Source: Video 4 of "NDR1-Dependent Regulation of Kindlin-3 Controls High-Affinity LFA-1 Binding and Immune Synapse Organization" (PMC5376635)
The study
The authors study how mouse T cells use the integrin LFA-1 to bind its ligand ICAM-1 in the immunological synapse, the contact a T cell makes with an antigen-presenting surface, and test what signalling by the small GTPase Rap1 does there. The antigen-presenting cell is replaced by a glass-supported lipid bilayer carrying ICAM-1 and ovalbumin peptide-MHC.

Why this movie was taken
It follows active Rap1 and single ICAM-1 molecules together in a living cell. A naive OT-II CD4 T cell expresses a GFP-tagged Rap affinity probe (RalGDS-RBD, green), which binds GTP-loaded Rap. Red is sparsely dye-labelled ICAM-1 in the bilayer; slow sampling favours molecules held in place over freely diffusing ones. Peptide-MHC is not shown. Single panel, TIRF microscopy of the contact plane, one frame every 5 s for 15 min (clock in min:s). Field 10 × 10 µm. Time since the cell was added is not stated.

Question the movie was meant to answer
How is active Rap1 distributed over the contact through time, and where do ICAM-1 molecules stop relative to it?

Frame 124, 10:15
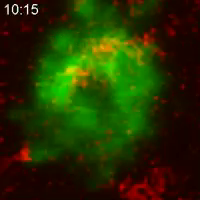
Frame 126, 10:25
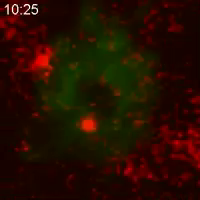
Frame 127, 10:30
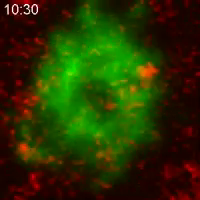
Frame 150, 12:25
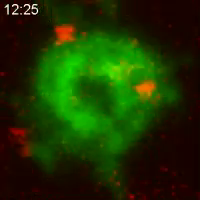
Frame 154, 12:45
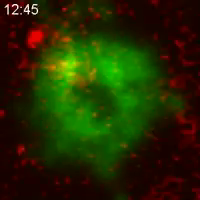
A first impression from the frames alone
ICAM-1 stays on a Rap1-rich arc for at least 70 s but shuttles along it instead of moving inward. Seen: bright ICAM-1 is on the same arc in every sample from 10:50 to 12:00. It lies on near-peak RBD probe signal and moves back and forth over about 1 µm along the arc, with two spots side by side at 11:40. It is gone at 12:05 while the arc stays bright. Established: LFA-1-bound ICAM-1 is usually thought to be carried centripetally by actin flow, and steady flow near 0.1 µm/s would move it several microns in this time. Inference: the inner rim may be a zone where inward flow stalls or runs tangentially, as along actomyosin arcs, so ICAM-1 is confined to the zone rather than fixed to one point. It could instead be rebinding, several molecules in turn, or a loosely tethered aggregate.

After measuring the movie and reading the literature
Bound ICAM-1 lingers along a Rap1-rich arc
In one event in one T cell, a spot of bound adhesion ligand kept appearing for 70 seconds along an arc rich in active Rap1 without moving inward; whether this was one molecule sliding to and fro or a few molecules held in turn cannot be settled from this movie, though molecules in turn is somewhat more likely.

A T cell holds the bilayer ligand ICAM-1 through the integrin LFA-1. The first reader saw ICAM-1 stay for 70 s on an arc of high active Rap1, shuttle along it, and suggested that inward flow stalls or runs sideways there. The tests that would decide the mechanism (dye counting, faster imaging, LFA-1 block, actin imaging) cannot be run on this file.

The sighting is real, in one event of one cell. A spot lies on the arc in 15 of 15 frames and is undetected in the frames just before and after. Linked automatically it gives runs of seven and five frames; shuffled frames rarely exceed five. Positions spread 0.45 µm along the arc, 0.05 µm across it, and do not move inward. Tangential steps (0.39 µm) exceed the jitter of a stationary spot (0.18 µm). Video 5, the same cell without red, confirms near-maximal Rap1 probe beneath it.

One molecule is not shown. Two sites are lit in 2 of 15 frames. In Video 2, a naive cell filmed fast enough to follow molecules, 14 long-held spots move 0.12 µm RMS per 5 s and in none of 1612 comparisons over 0.6 µm; here 8 of 14 steps exceed 0.3 µm. Thinned to 5 s, 63 of 176 Video 2 links join different or broken tracks. I therefore favour molecules held in turn, at only about 50%. Against it: 113 of 176 links were the same molecule in a more crowded field; some positions are intermediate; frame 131 needs an extra holder; steps within each segment remain large; and positions are ordered in time. One mobile molecule keeps about 28%.

The flow idea is untested. No tangential bias appears in Videos 2, 3 or 6, and the spot reverses direction. Yet one result favours some stalling: in Video 2 all six in-cell tracks over 30 s drift slowly inward, at up to 0.008 µm/s, while none of three main-movie runs does. This also qualifies the authors' statement that they failed to detect centripetal movement in naive cells. Turnover would also hide such slow drift.

Arrest at Rap1-rich sites, lasting up to 175 s, is in the source, and Fig. 3B, drawn from this cell, seems to pool these positions into a stripe of dots on this arc. What remains new is only their order in time, in one event.

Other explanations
1. One LFA-1-bound ICAM-1 moving along the arc, about 28%. For: ordered positions, intermediate positions, 0.05 µm spread across the arc. Against: two sites in 2 of 15 frames; 0 of 44 long tracks in Videos 2 and 3 with comparable spread.
2. Tangential flow, or stalled inward flow, on actomyosin arcs, about 7% and untested: no actin or myosin imaged. For: slow inward drift in Video 2 (6 of 6 in-cell tracks over 30 s, -0.001 to -0.008 µm/s) would predict up to about 0.5 µm inward in 70 s, and none is seen here. Against: direction reverses; the green arc does not move with the spot; arcs reported in B cells flow inward; no tangential bias in Videos 2, 3 or 6 (8 of 17, 9 of 27, 12 of 26 tracks).
3. Multi-dye aggregate or bilayer defect, about 10%. For: an ICAM-1 spot off the lower-left edge recurs through the movie, so held ICAM-1 exists away from the ring; this spot is wide (Gaussian sigma about 0.25-0.5 µm). Against: that one stays put; this one comes and goes on the arc.
4. Drift, compression or chance, about 5%. Against: stationary spot and registration, shuffles.

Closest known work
Nearest, opened: PMC5376635 (source). Same cell, same arrest on the Rap1-high inner pSMAC without centripetal motion. Left as new: only the order of positions in time along the arc, in one event.
- PMC5778112 (opened, passages): integrin engagement slows centripetal actin flow, and flow falls toward the centre; bears on a stall zone, no single-ICAM-1 tracking in the passages read.
- PMC9142150 (opened, passages): B-cell actomyosin arcs promoted by LFA-1/ICAM-1, flowing inward.
- PMC5560663 and PMC2768823 (search openings only): pSMAC arcs in mouse T cells; two-state LFA-1 mobility.
Six searches gave no title or opening that reports ICAM-1 shuttling along a synaptic arc.

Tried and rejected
- Counting dyes by brightness: per-frame scaling and saturation.
- Spot following the green maximum: r = 0.18.
- pMHC microcluster carrying the spot: none seen tracking it in Video 5; a blue focus recurs just inside the lower arc.
- General tangential bias: none (8 of 17, 9 of 27, 12 of 26 tracks). The largest Video 2 excursions are mainly radial.
- Other main-movie runs: 76-86 (radial/tangential RMS 0.11/0.14 µm) and 88-95 (0.17/0.27 µm) stay put.
- An earlier draft of this report compared 15 occupied frames with shuffled linked runs, which are different statistics, and called absence of inward motion general; both are corrected here.

